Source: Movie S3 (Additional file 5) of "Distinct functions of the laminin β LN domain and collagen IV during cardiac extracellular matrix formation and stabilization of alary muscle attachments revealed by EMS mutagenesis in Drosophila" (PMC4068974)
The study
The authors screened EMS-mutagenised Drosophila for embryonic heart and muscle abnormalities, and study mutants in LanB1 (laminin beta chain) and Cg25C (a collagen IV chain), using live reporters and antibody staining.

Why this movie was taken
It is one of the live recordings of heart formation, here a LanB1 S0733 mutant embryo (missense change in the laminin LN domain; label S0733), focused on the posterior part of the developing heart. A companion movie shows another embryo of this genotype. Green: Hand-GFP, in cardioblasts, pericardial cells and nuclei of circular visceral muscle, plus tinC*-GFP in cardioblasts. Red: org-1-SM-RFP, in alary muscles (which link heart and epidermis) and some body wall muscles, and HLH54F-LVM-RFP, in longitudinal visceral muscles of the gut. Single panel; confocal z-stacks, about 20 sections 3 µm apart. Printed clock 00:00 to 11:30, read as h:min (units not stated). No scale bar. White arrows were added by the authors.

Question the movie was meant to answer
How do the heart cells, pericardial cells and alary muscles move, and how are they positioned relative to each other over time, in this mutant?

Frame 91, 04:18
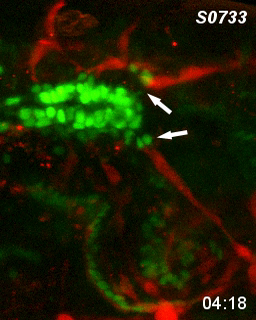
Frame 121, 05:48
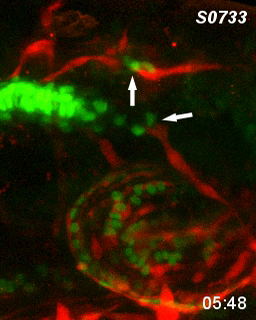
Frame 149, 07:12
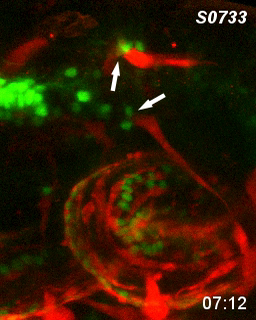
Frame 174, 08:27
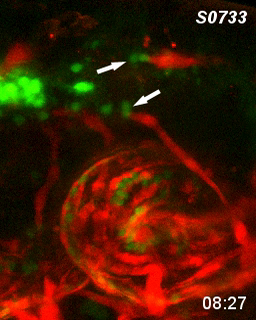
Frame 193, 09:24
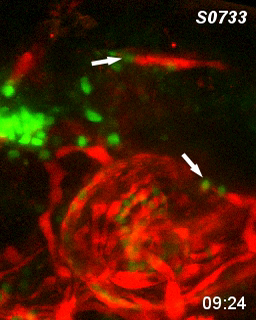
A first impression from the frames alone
Contacts fail in a consistent order: pericardial cells leave cardioblasts and one another but stay on alary muscle. Frames: from about 03:42 on one side and by 04:18 on the other, GFP-positive, probably pericardial, cells stay at the rear alary muscle tips while the cardioblast mass moves away. The second muscle keeps two such cells through its 09:24 release and to 11:30. Established: laminin is a core basement-membrane component, and LN domains support network assembly. Inference: a general laminin defect might weaken all these junctions alike, yet the muscle-pericardial junction survives. It may use other adhesion molecules, residual matrix or direct cell contact, or simply carry less stress. Both sides show the same order, which argues against a chance tear.

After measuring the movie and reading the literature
Heart-flanking cells leave the heart with their muscle
In two fly embryos with a weakened laminin, cells flanking the heart came away from it while staying at the tips of its suspending muscles (4 of 4 muscles followed), which the paper itself reports and explains.

What could not be shown comes first. Contact at the membrane is untestable, because the GFP marks mainly nuclei. The 'consistent order on both sides' failed: a break between pericardial cells (PCs) is seen at 1 of 4 muscle tips, and there the heart-PC and PC-PC gaps widen together over frames 105-118.

The fly heart is flanked by PCs and tied to the body wall by alary muscles (AMs). In this laminin LN-domain mutant the heart pulls forward as its rear anchorage fails, and PCs stay on the muscle tips. That part is real: 2 of 2 tips here and 2 of 2 in the companion mutant depart with PCs, against none in one shorter control recording. Three of the four clearly keep them to the end; the upper one here is ambiguous by frame 214.

On the lower side a nucleus lies within 13 px of the tip in 101 of 127 frames, against 31-51% for random nearby points; in frames 171-192 that test barely separates, and two or more nuclei were detected in only 36 of 127. The strongest evidence is co-movement: between frames 192 and 193 the muscle recoils and two nuclei go about 90 px with it, while the gut shifts about 7 px. Just before, a chain of about three nuclei bridges this muscle and its neighbour; afterwards one bright cell stays at the neighbour. This single event is the only PC-PC break seen.

The source paper already gives the main point. It used time-lapse to see the order of events, reports PCs pulled away by AMs in all 20 late mutant embryos, citing this movie, and concludes that the matrix between PCs and cardioblasts is the weakest link. Figures 4 and 5 show PCs at detached muscle ends; Figure 7 shows broken laminin and nidogen along the mutant heart; Figures 1 and S1 show the muscle detachment, with one weaker LanB1 allele often keeping its posterior attachment. Similar heart-PC failure is known in lonely heart and pericardin larvae.

Why the AM-PC link survives is untested. AM ends surround PCs, so a wrapping contact in series with a weakened matrix is the simplest account (inference). Junctions in series carry about equal force, so 'less stress' would need a larger contact area. Without AMs, far PC displacement is nearly lost in the one movie opened, as the paper says. What remains new is one PC-PC release, of low interest.

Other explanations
1. Different adhesion molecules spare the AM-PC junction: about 30%, compatible with the best explanation. For: the paper raises differential receptor use. Against: untested here.
2. Geometry: AM ends wrap PCs, so larger contact area and lower stress at equal force: about 50%, compatible. For: published ultrastructure cited in the paper. Against: area and force not measured here.
3. PCs were poorly attached or lagged, independently of muscle pull: partial contributor, about 40%. For: lagging PCs in S4 and mild detachment in S6. Against: far displacement is rare without AMs.
4. Tip cells are not PCs: about 4%. Against: they come from the heart flank; Odd staining.
5. Projection overlap only: about 4%. For: chance proximity 0.31-0.51. Against: two cells co-move with the recoil.
6. A fixed junction-failure order with PC-PC second: about 8%. Against: 1 of 4 tips shows a PC-PC break, timing unresolved, chain re-bunches.

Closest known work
Nearest: PMC4068974 (source; opened): same phenomenon, same movie, same weakest-link conclusion. Left as new: only one PC-PC release at 09:21-09:24, not claimed as a rule.
PMC3708815 (passages opened): lonely heart and pericardin mutants lose PC adhesion to the heart, which ruptures the AM-heart connection; differs in genes, and the cited data are larval. It cites PC detachment in lanA and lanB2 mutants.
PMC10822924 (passages opened): review restating AM detachment in LanB1 and Cg25C mutants.
PMC5936059 (search abstract only): cardiac matrix connects heart with AMs and holds PCs close.

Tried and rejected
First automatic tip tracker jumped to gut and neighbouring muscle; discarded for hand-set anchors. My own earlier order (heart gap first by 15-20 min, from x-only gaps of) was withdrawn after retracking with 2-D distances. In a check the second nucleus track stuck at one point after frame 118; later values discarded. Drift as cause of the jump rejected (about 7 px against about 90 px). Spliced or repeated frames rejected beyond frames 1-4. The phase-correlation shift of the upper red region was not used. A search for the original 'broken hearted' papers did not return them.

